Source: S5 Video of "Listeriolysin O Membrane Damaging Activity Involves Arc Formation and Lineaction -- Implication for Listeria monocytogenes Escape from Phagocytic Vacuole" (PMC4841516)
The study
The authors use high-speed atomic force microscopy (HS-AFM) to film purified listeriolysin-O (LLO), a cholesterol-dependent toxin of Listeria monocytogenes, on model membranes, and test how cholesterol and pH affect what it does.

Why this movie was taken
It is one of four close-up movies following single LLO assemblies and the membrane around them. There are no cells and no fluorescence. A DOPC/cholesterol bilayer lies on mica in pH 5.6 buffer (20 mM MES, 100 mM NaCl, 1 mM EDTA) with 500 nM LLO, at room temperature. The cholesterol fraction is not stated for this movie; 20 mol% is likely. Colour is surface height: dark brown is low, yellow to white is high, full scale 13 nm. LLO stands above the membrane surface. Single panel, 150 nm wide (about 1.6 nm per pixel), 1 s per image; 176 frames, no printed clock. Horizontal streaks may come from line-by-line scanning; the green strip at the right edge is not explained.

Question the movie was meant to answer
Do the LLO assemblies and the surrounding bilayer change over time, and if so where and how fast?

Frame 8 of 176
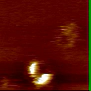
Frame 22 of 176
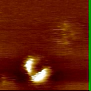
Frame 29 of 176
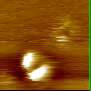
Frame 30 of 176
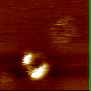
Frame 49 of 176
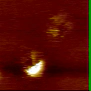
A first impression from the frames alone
An LLO arc is lost in two phases: reversible shortening from the joint end, then collapse of the remaining stub in 1-2 s. The frames show the tall core at roughly full length in frame 22, shortened at the joint by frame 26, partly recovered by frame 31, a ragged stub in frame 36, and replaced by low flickering material by frame 41 (the notes place the final loss in frames 36-38). From other work, prepore arcs of this toxin family drop and insert; the background does not say whether they do so subunit by subunit from an end or all at once. An end-first phase followed by an abrupt one would fit fraying or insertion of end subunits until a shorter oligomer becomes unstable (inference). Detachment, or the tip eroding an exposed end, could give the same sequence. The remnant is only 1-3 nm high, lower than the roughly 7 nm reported for inserted LLO, so simple insertion does not explain it fully.

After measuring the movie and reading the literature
Toxin arc shortens at one end, then collapses
In this one case, an upright arc of the Listeria toxin listeriolysin-O loses about a third of its length at the end next to a neighbouring arc, stays as a flickering stub for about ten images, then disappears within one or two images, perhaps by dropping into the membrane as the authors describe for other arcs.

Listeriolysin-O assembles on membranes as tall prepore arcs about 11 nm high, which later drop to about 7 nm as they insert. In this movie two tall arcs form a V; one of the two is lost. The tests that would show how (tip force, locked toxin, unsaturated heights) cannot be run on these files, so the mechanism is inferred.

What is seen in that one arc: after correction for drift and local membrane height, the far end stays still while the joint end recedes about 5 pixels, from 24.5 to 16.0 nm of tall length. A permutation test that allows for correlated frames gives p=0.034, and the shift remains without the bright frames 27-29. The largest change is a step at frame 25. The stub is tall in frame 36, partly present in frame 37 and gone in frame 38.

What speaks against the first reader's account: the 'reversible' recovery peaks in frames 27-29, when the display background was raised; without them only scatter remains, and similar joint flicker occurs before frame 15. And the joint end is not favoured in general: in S4 the right arm of a similar V recedes from its free end while its joint side stays. So joint-first loss is 1 of 2 arms, and a critical stub length rests on one stub.

Partial then fast loss repeats in one of three other movies opened, S4, in two assemblies. A limb of one arc drops within two images while other pieces of the same arc stay tall for over 30 s; a V pair mostly goes at frame 110, with brief tall returns. S2 and S3 show no such loss.

Piecewise insertion is the likeliest reading, at about 60%. Two measurements oppose it: the remnant is 1-2 nm here and about 2.4 nm in S4, not 7.3 nm, and the brief tall returns in S4 fit mobile fragments better. The 7.3 nm standard comes from a magnesium buffer and these films are in EDTA, so detachment stays open, at about 25%.

The source plots gradual loss of prepore length in Fig 2e, pictures the loss of one arc of a V in Fig 2f, and calls the process insertion. The nearest earlier paper already found partly inserted LLO rings and called insertion gradual; streptolysin O later showed end-started conversion. What is left as new is a ten-image pause in one arc. This is an ordinary instance of known behaviour.

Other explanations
1. Detachment or sideways escape of tall pieces, leaving a membrane defect. FOR: remnant far below 7 nm; brief tall streaks after the loss in S4. AGAINST: no fragment is seen leaving; a rim persists. About 25%. Loss of subunits from the end into solution is included here; against it are the step rather than steady loss and the intermediate height (about 2-7 nm) at the vacated tip, which tip broadening could also give.

2. Tip-driven loss or sweeping of a loose end. FOR: single-line edges; recovery coincides with frames of raised offset, one (29) with long trailing streaks; a trailing-edge measure correlates with area in frames 24-36 (rho 0.57, p=0.04) but not in frames 1-23 (rho 0.33, p=0.13); force triggers collapse in hybrid oligomers in PMC9884259. AGAINST: low oscillation amplitudes; the lower arc survives. About 10% as sole cause; a contribution to the flicker is plausible. Not tested: tip force is unknown.

3. Display or analysis artefact only. REJECTED for the net shortening and the loss, which survive local referencing, drift correction and removal of frames 27-29; plausible for part of the recovery. About 5%.

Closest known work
NEAREST: PMC5381700 (opened by keyword), LLO by AFM. Same toxin: about 40-50% of oligomers have 10-11 nm arc segments, read as partially inserted; insertion is called gradual; time lapse shows parts dropping before the whole ring. Differs: inserted parts are 7 nm high, and the passages read give no end tracking at 1 s.

PMC9884259 (opened), streptolysin O by HS-AFM. Same: conversion starts at an arc end and propagates; most oligomers drop within one frame, some more slowly; height gradient along the arc. Differs: other toxin, about 50-100 nm/s, 6-8 nm pore remains, no stub lasting seconds in the parts read.

PMC4841516 (source, opened): Fig 2e, gradual then complete loss of tall length in a different assembly.

PMC4381977 (suilysin, opened by keyword): prepore 10-11 nm to pore about 7.5 nm, mobile prepores, lipid ejection; no end-first sequence in the passages read.

PMC4714976 (perfringolysin O, NOT opened, abstract only): compressive force drives collapse.

LEFT AS NEW: only the detail that one LLO arc lost one end, paused about ten images, and then went.

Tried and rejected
Joint-first loss as a rule: rejected as a general claim. In S4 the right arm of the V recedes at its free end (top row 26.7±1.0 to 32.4±1.4) with the joint side fixed (41.9±0.3 to 42.9±0.6); the left arm changes little (top 31.9 to 31.9, bottom 42.9 to 41.0); a reference blob moved 0.4 row.

Fixed-threshold blob length without local reference: arcs merge. Watershed split: joint end noisy, cross-check only. Phase correlation failed on a library argument. Ends at 3.5 nm run into the lower arc, so 6 nm was used. S4 frame 109 gives zero area because its background is 8.5 nm; ignored. Slow-scan direction not established, so whether frame 37 is a mid-scan collapse or loss of the far half first is open.

